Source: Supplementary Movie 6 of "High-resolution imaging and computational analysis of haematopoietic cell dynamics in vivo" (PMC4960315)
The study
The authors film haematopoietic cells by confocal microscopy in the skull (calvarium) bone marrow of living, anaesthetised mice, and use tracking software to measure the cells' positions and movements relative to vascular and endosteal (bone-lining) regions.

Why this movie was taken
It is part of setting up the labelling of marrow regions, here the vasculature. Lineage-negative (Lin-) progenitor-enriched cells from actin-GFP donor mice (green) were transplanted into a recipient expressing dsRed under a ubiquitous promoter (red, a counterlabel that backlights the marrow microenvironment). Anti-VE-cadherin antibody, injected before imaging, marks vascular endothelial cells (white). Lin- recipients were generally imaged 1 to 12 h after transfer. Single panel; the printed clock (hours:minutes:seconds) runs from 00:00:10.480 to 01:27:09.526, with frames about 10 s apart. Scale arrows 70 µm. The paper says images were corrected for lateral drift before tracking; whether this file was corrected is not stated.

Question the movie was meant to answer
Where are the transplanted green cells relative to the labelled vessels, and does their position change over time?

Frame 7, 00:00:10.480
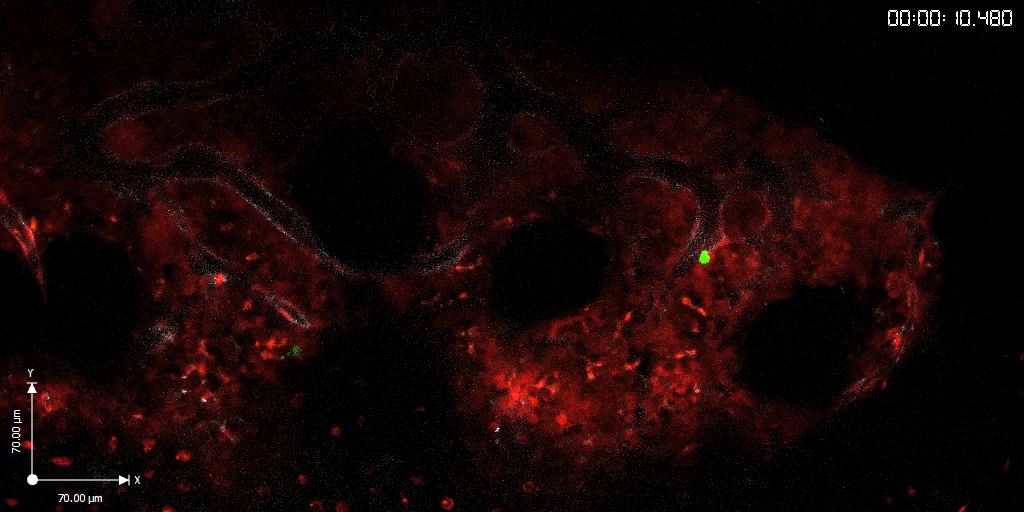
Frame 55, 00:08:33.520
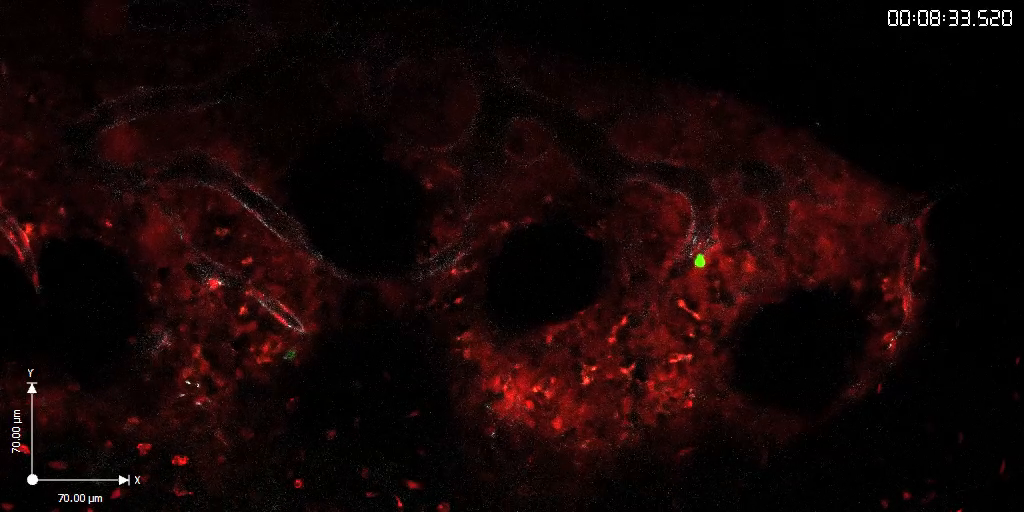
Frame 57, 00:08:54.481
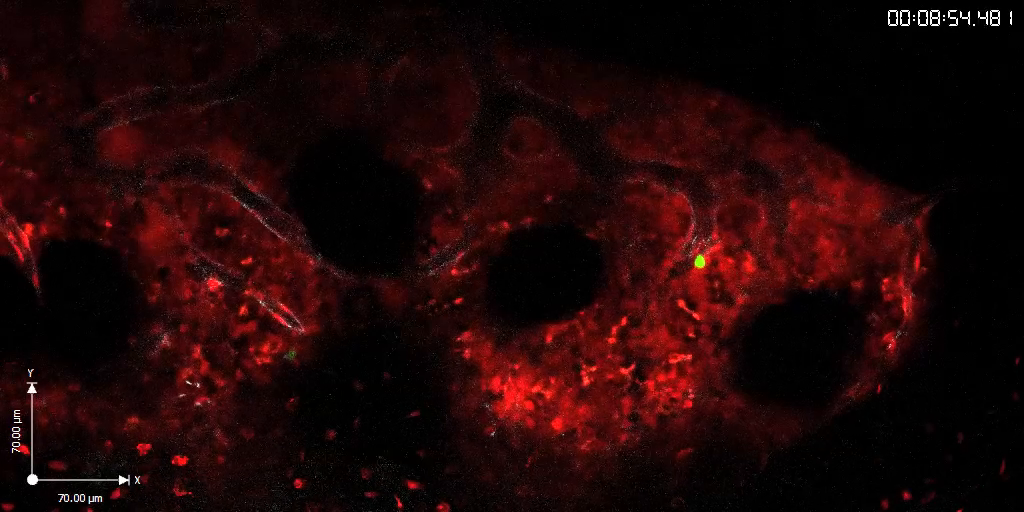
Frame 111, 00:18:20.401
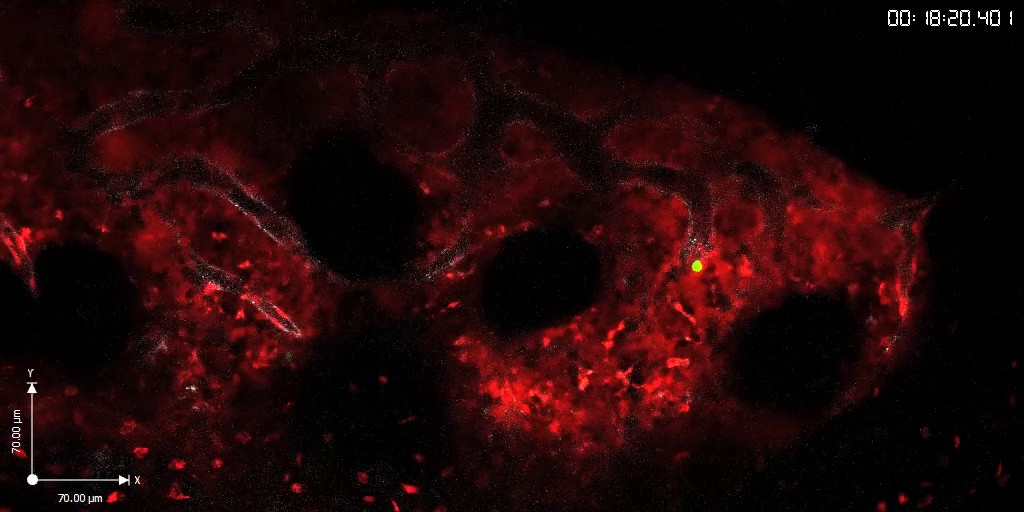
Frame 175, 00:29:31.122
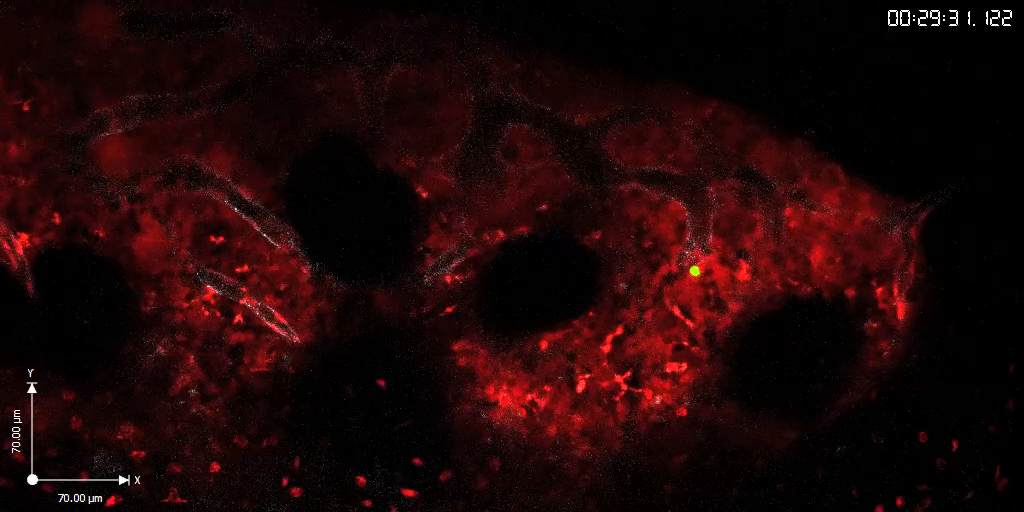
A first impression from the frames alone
The donor cell loses a vessel-facing point and stays round even when the opening depth is approximately re-sampled. Seen: in the opening minutes the cell is pear-shaped, roughly 8 by 10 µm, with its narrow end toward the channel (clear in frames 35, 49 and 78). It is slightly lobed around frames 106-149 and nearly round from frame 163. After the focal step, frames 205-305 bring back structures seen in the opening minutes, such as the sharp wall beside the cell, yet the cell is round and about 7 µm. Focus alone is therefore a weaker explanation than the notes allowed. Inference: the cell may have retracted a rear or tethering process after recently crossing the endothelium, or relaxed after settling. Crossing itself is not seen, and the depth match is only approximate.

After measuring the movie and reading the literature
One marrow cell withdraws its point, then rounds
One transplanted blood progenitor beside a marrow vessel briefly pushes a thin tip towards the vessel, loses its tapered shape over about half an hour, and is mostly round afterwards even when the microscope returns to a similar depth.

This rests on one cell. No z-stack exists, so the decisive test of depth cannot be run, and neither usable companion film shows the same change (0 of 2).

Within those limits the first reader's observation is in the pixels. In the first eight minutes the donor cell is about 1.3 times as long as wide; after the focus step it is about 1.1, and no later stretch of equal length exceeds 1.16. The outline was measured on green minus blue, because the grey vessel label leaks into green and imitates a tip just after refocusing. With tissue movement removed, the vessel-facing edge withdraws about 3 µm, the far edge shifts less than 1 µm and the width is constant. Bleaching should shrink all sides.

The time course is not one smooth retraction. A thin tip grows from frame 30 to 36 and is gone by 42, while nearby tissue stays highly correlated. Long-tip frames number 8 of 49 in the opening, all pointing to the channel, and 0 of 444 in the later frames tested. Weaker elongations at 146-158 and 375-388 remain, so the late cell is mostly, not permanently, round.

Focus is the strongest rival. Matching the tissue with the cell masked, frames 206-240 resemble frames 70-90 in dsRed and roughly 9-90 in the vessel label, better than the frames just before the step. At that matched depth and similar gain the difference is real in direction but modest, 1.19 against 1.10, and one late window is as elongated as frames 57-90. By frames 263-305 depth has drifted again, so the reader's range to 305 is only partly re-sampled. Against focus, the refocusing sweep exposed no long tip, and the opening tip came and went in a stable plane.

Cell-driven shape change is therefore favoured, at about 65%. That it reflects settling is inferred. Release of a rear after crossing the endothelium is untested: no crossing is seen, although the centre does move slightly inwards.

The source figure of this experiment is a single still with a round cell, and the passages examined do not discuss shape. Published skull-marrow imaging already reports that moving progenitors change shape continually and stopped ones remain round. What is left is one small, vessel-facing, minute-scale example. Fast z-stacks soon after transfer, with a lumen dye and many cells, would decide whether the tip touches the vessel and what it means.

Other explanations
1. Slow focus drift takes the taper out of plane: about 20%. For: single plane with steady drift; small matched-gain difference; match does not single out the pear-shaped frames. Against: the tip came and went while the plane was stable, and the focus sweep at 202-208, including a clearly different plane at 203, shows no long tip. A tilted process outside every sampled plane is not excluded.
2. Trailing process or tether released after recent endothelial crossing (first reader's idea), as the specific cause of the shape change: about 10%. For: it faces the vessel, and the centroid moves about 2-3 px (1.5-2 µm) into marrow by frame 305. Against: no crossing filmed, contact with endothelium not resolved, and the tip lengthens before it goes.
3. Display gain, bleaching or threshold: about 3%. For: dsRed brightness jumps at frame 57 and green is saturated; area falls overall. Against: width does not shrink with length, and AR rose and fell before frame 57.
4. Grey VE-cadherin signal read as tip: about 2% for the main effect. It does explain false raw-green peaks near AR 1.6 at 205-207, which drop to 1.14-1.24 after subtraction.
5. Squeezing by neighbours or light damage: low, not testable.

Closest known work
Nearest, PMC4649139 (passages read): skull-marrow imaging of transplanted human and mouse stem and progenitor cells. Same: moving cells continually change shape, stopped ones remain rounded, sphericity rises as cells stop. Differs: populations at 16 h to days, measured against bone. Left as new: one minute-scale, vessel-facing tip in one progenitor that then rounds within about half an hour.
PMC10431918 (passages read): extravasating neutrophils elongate and release a rear held at the outer vessel wall. Same: vessel-side process. Differs: other cell type, inflammation, crossing seen and the cell moves off.
PMC9346000 (passages read): neonatal stem cells attaching to marrow vessels; no such tip in the passages returned.
PMC7311390, PMC6581778, PMC13694715 (abstracts only, not opened): progenitor polarity and crossing, lymphocyte actin in crossing, rear detachment in leukocytes.

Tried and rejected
Repeated vessel probing was considered and dropped: long-tip frames occur in one opening stretch only, 8 of 49 against 0 of 444 later. One smooth retraction was also dropped because the tip lengthens first. Raw green gave false elongation at 205-207 from the labelled wall. The taper ratio was too noisy. Segmentation of frames 1-5 picked up the title card. First registration failed on a software argument and was redone. A check lost the Movie 2 cell; a check tracked it. Movie 3 segmentation found too few cells; Movie 1's cell was too dim. The second green object in this film was too faint to serve as control. The frame-wise rank test is not relied on because successive frames are correlated (lag-1 0.66).

